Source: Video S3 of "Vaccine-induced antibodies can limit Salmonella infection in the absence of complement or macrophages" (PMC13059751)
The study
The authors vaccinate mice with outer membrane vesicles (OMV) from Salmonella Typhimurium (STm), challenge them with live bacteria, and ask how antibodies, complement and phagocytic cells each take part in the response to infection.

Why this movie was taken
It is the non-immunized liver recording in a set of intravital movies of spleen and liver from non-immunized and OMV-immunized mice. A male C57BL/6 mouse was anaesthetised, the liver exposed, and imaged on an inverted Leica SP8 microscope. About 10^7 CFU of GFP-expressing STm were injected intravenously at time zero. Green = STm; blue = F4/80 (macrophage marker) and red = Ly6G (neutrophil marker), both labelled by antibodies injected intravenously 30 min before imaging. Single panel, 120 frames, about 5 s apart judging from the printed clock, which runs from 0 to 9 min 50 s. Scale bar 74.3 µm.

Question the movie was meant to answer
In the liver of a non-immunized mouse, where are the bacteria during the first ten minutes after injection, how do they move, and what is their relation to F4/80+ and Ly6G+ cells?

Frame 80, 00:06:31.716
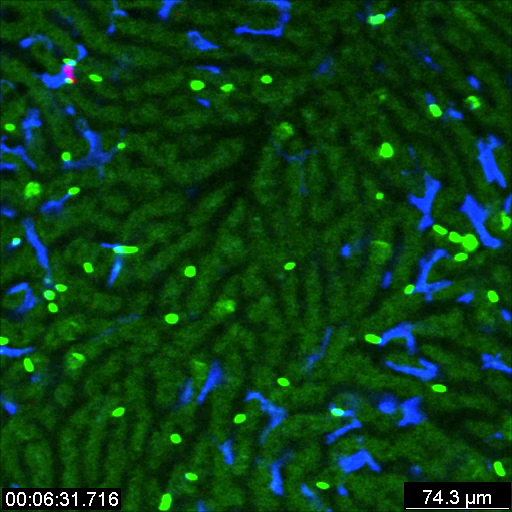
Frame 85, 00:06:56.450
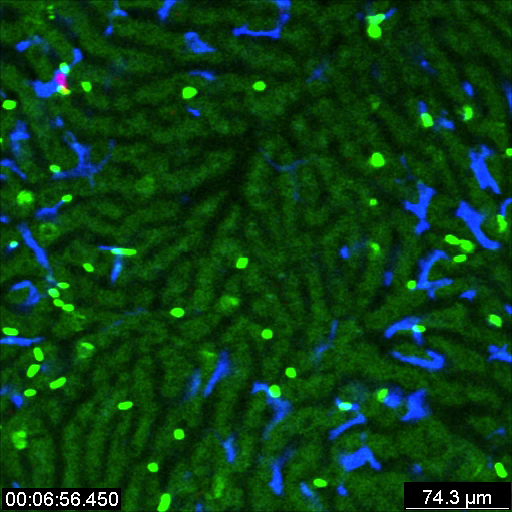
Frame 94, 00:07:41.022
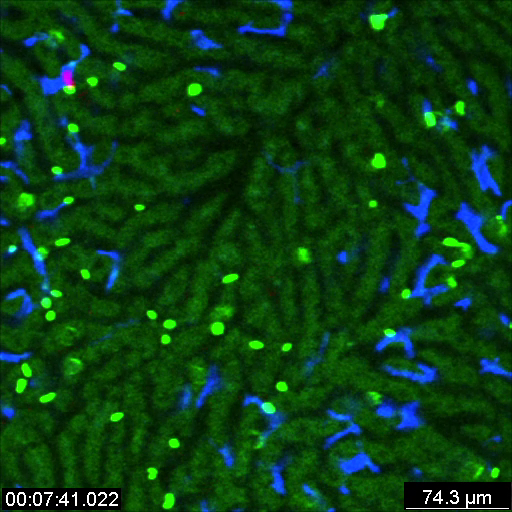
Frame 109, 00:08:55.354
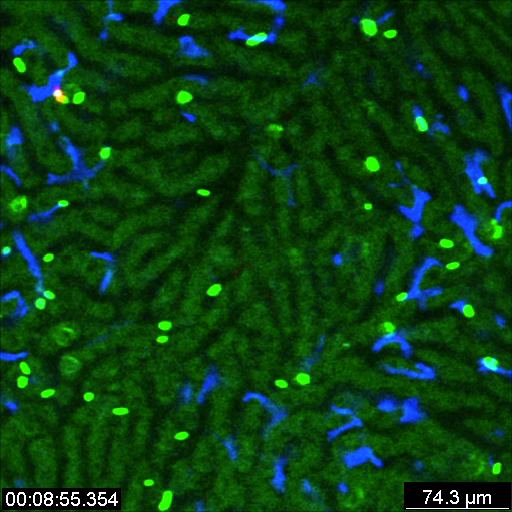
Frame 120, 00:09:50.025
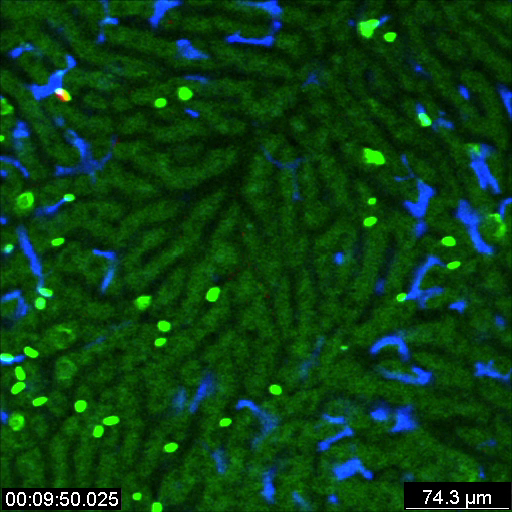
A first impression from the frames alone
Cell-sized round GFP halos with a brighter rim or crescent, not matched by F4/80 or Ly6G. Frames: a patchy GFP signal appears beside the angular macrophage by about 6:26. From about 7:16 to 9:50 it is a faint round glow roughly 13-17 µm across (estimated from the scale bar) with a bright crescent on one side. One or two left-side sites also end ring-like after looking compact or ragged. Nearby STm stay small and sharp in the same frames, so a whole-field focus change is not enough. Inference: STm or released GFP may lie inside or around an unlabelled cell such as a monocyte, an F4/80-low macrophage or endothelium, a host compartment the two markers would miss. A local out-of-plane clump is the main alternative.

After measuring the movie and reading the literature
Ring-shaped bacterial glows are probably blurred bacteria
A few Salmonella sites in the living liver look like cell-sized glowing rings, but each isolated one followed (4 of 4) appeared within one 5-second frame, which fits bacteria lodging slightly out of focus better than bacteria filling a host cell, although no depth images exist to prove it.

No z-stack or membrane label exists for this movie, so the test that would settle the question cannot be run. What follows separates what is seen from what is inferred.

Seen: in the non-immunized liver most Salmonella are small, bright, sharp objects, but a few sites show a round glow with a bright arc and often a darker centre. I followed four isolated halos and one clump. All four isolated halos appeared between one frame and the next, at about 1:24 and 2:14 (lower left), 5:07 (left edge) and 6:26 (right edge). Two were clearly wider than an attached compact bacterium at once; the lower-left pair started near compact size and spread later. Footprints reach about 14-20 µm. Size alone is weak evidence for a host cell, because ordinary bacteria here already measure about 10 x 7 µm.

The first reader proposed bacteria or GFP in an unlabelled cell. Sudden onset in 4 of 4 argues against slow filling, though not against a cell out of plane. The lower-left neighbours share one arc in one direction (0.90 unrotated, at most 0.74 rotated; best unrotated in 7 of 9 time bins). They spread and lose about half their peak brightness, but their summed green falls only 19-27%, against 20-23% in two compact controls. Meanwhile F4/80 fades in that region but rises at upper right, which suggests a regional change in depth. Similar objects occur in spleen and immunized liver, 2 of 4 movies opened.

Several results do not help. Over ten pairs of halos the unrotated match was best in only five; no distant pair of three agreed, and two immunized-liver pairs matched better rotated. A common optical shape is therefore convincing only locally. The lower-left pair do not flicker together (r=0.16), and the edge halos show no focus trend. The raggedness of some outlines could be movement during the scan.

I infer that off-plane bacteria are most likely, about 65%, and a host compartment about 10%. The paper prints the left halo in Fig 2B without comment; Fig S2 shows no obvious ring, and the text read describes none. The nearest optical paper opened supports loss of peak and blur in depth, not these rings. Endothelial uptake is known for viruses (abstracts). What remains is a modest caution: stationary halos may enter counts as F4/80-negative bacteria.

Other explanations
1. STm moving or rotating in place during the scan (about 13%; may add to the first). For: ragged or striped outlines in some frames. Against: H3/H4 arcs keep their direction for minutes, and 10-frame medians are smooth. Not separately tested, since scan settings are unknown.

2. STm in, or GFP filling, an unlabelled host cell such as a monocyte, F4/80-low macrophage or endothelium (about 10%). For: cell-like size, no F4/80 or Ly6G in 3 of 4 halos (H1 touches macrophages), persistence, different crescent directions at distant sites. Against: sudden onset in 4 of 4, matched H3-H4 arcs, and no cell outline independent of GFP. Not excluded.

3. Clump partly in focus over a blurred part (about 8%). H5 fits: a saturated blob in frames 70-81 loses its in-focus part by frame 83, leaves an arc, and the arc is gone by frames 108-112. One site of five.

4. Lysis with release of GFP (about 4%). H3 and H4 fade, but slowly, with almost constant summed light. H5's step loss is the nearest case; departure or movement out of plane explains it equally well.

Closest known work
Nearest opened: PMC13059751 (source). Same movie; Fig 2B shows a halo but does not discuss it. What is left as new is only a measured description and caution, not a biological finding.

PMC4379090 (opened): refractive-index mismatch broadens the point spread function (mainly axially) and lowers its peak with depth; lateral resolution of in-focus beads was not impaired. It supports the principle of blur in depth, not these particular lateral rings or crescents, and used beads and fixed brain.

PMC13722319 (opened): review of Kupffer cell capture; cites Wang et al. 2023 on sinusoidal endothelial capture after vaccination, which was not found in the search and not read.

PMC10964407 and PMC3182912 (abstracts only): sinusoidal cells or endothelium take up phage and adenovirus; keeps the unlabelled-cell rival possible, but viruses, not ring-like bacteria.

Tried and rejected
Repeated or spliced frames: smallest frame difference 6.3, so none. Whole-field defocus: F4/80 sharpness 25.6-35.4, no global loss; change is regional. Breathing-coupled brightness: H3-H4 r=0.16, H3-H2 0.11, H4-H2 0.01, not supportive; correlation with lateral drift up to 0.41 for H3 only. Shape test over all pairs: 5 of 10 best unrotated, so not general. H3-H4 by time bin: 7 of 9, with bins 30 and 100 best at another rotation and the last bins by small margins. Automatic halo counts between movies not used, because the detector took autofluorescence and bright clusters. First tissue tracker drifted, replaced by template tracking. Two of four compact-control seeds failed. Crescent directions for H3 and H5 in a check are unreliable because of saturation and neighbours.

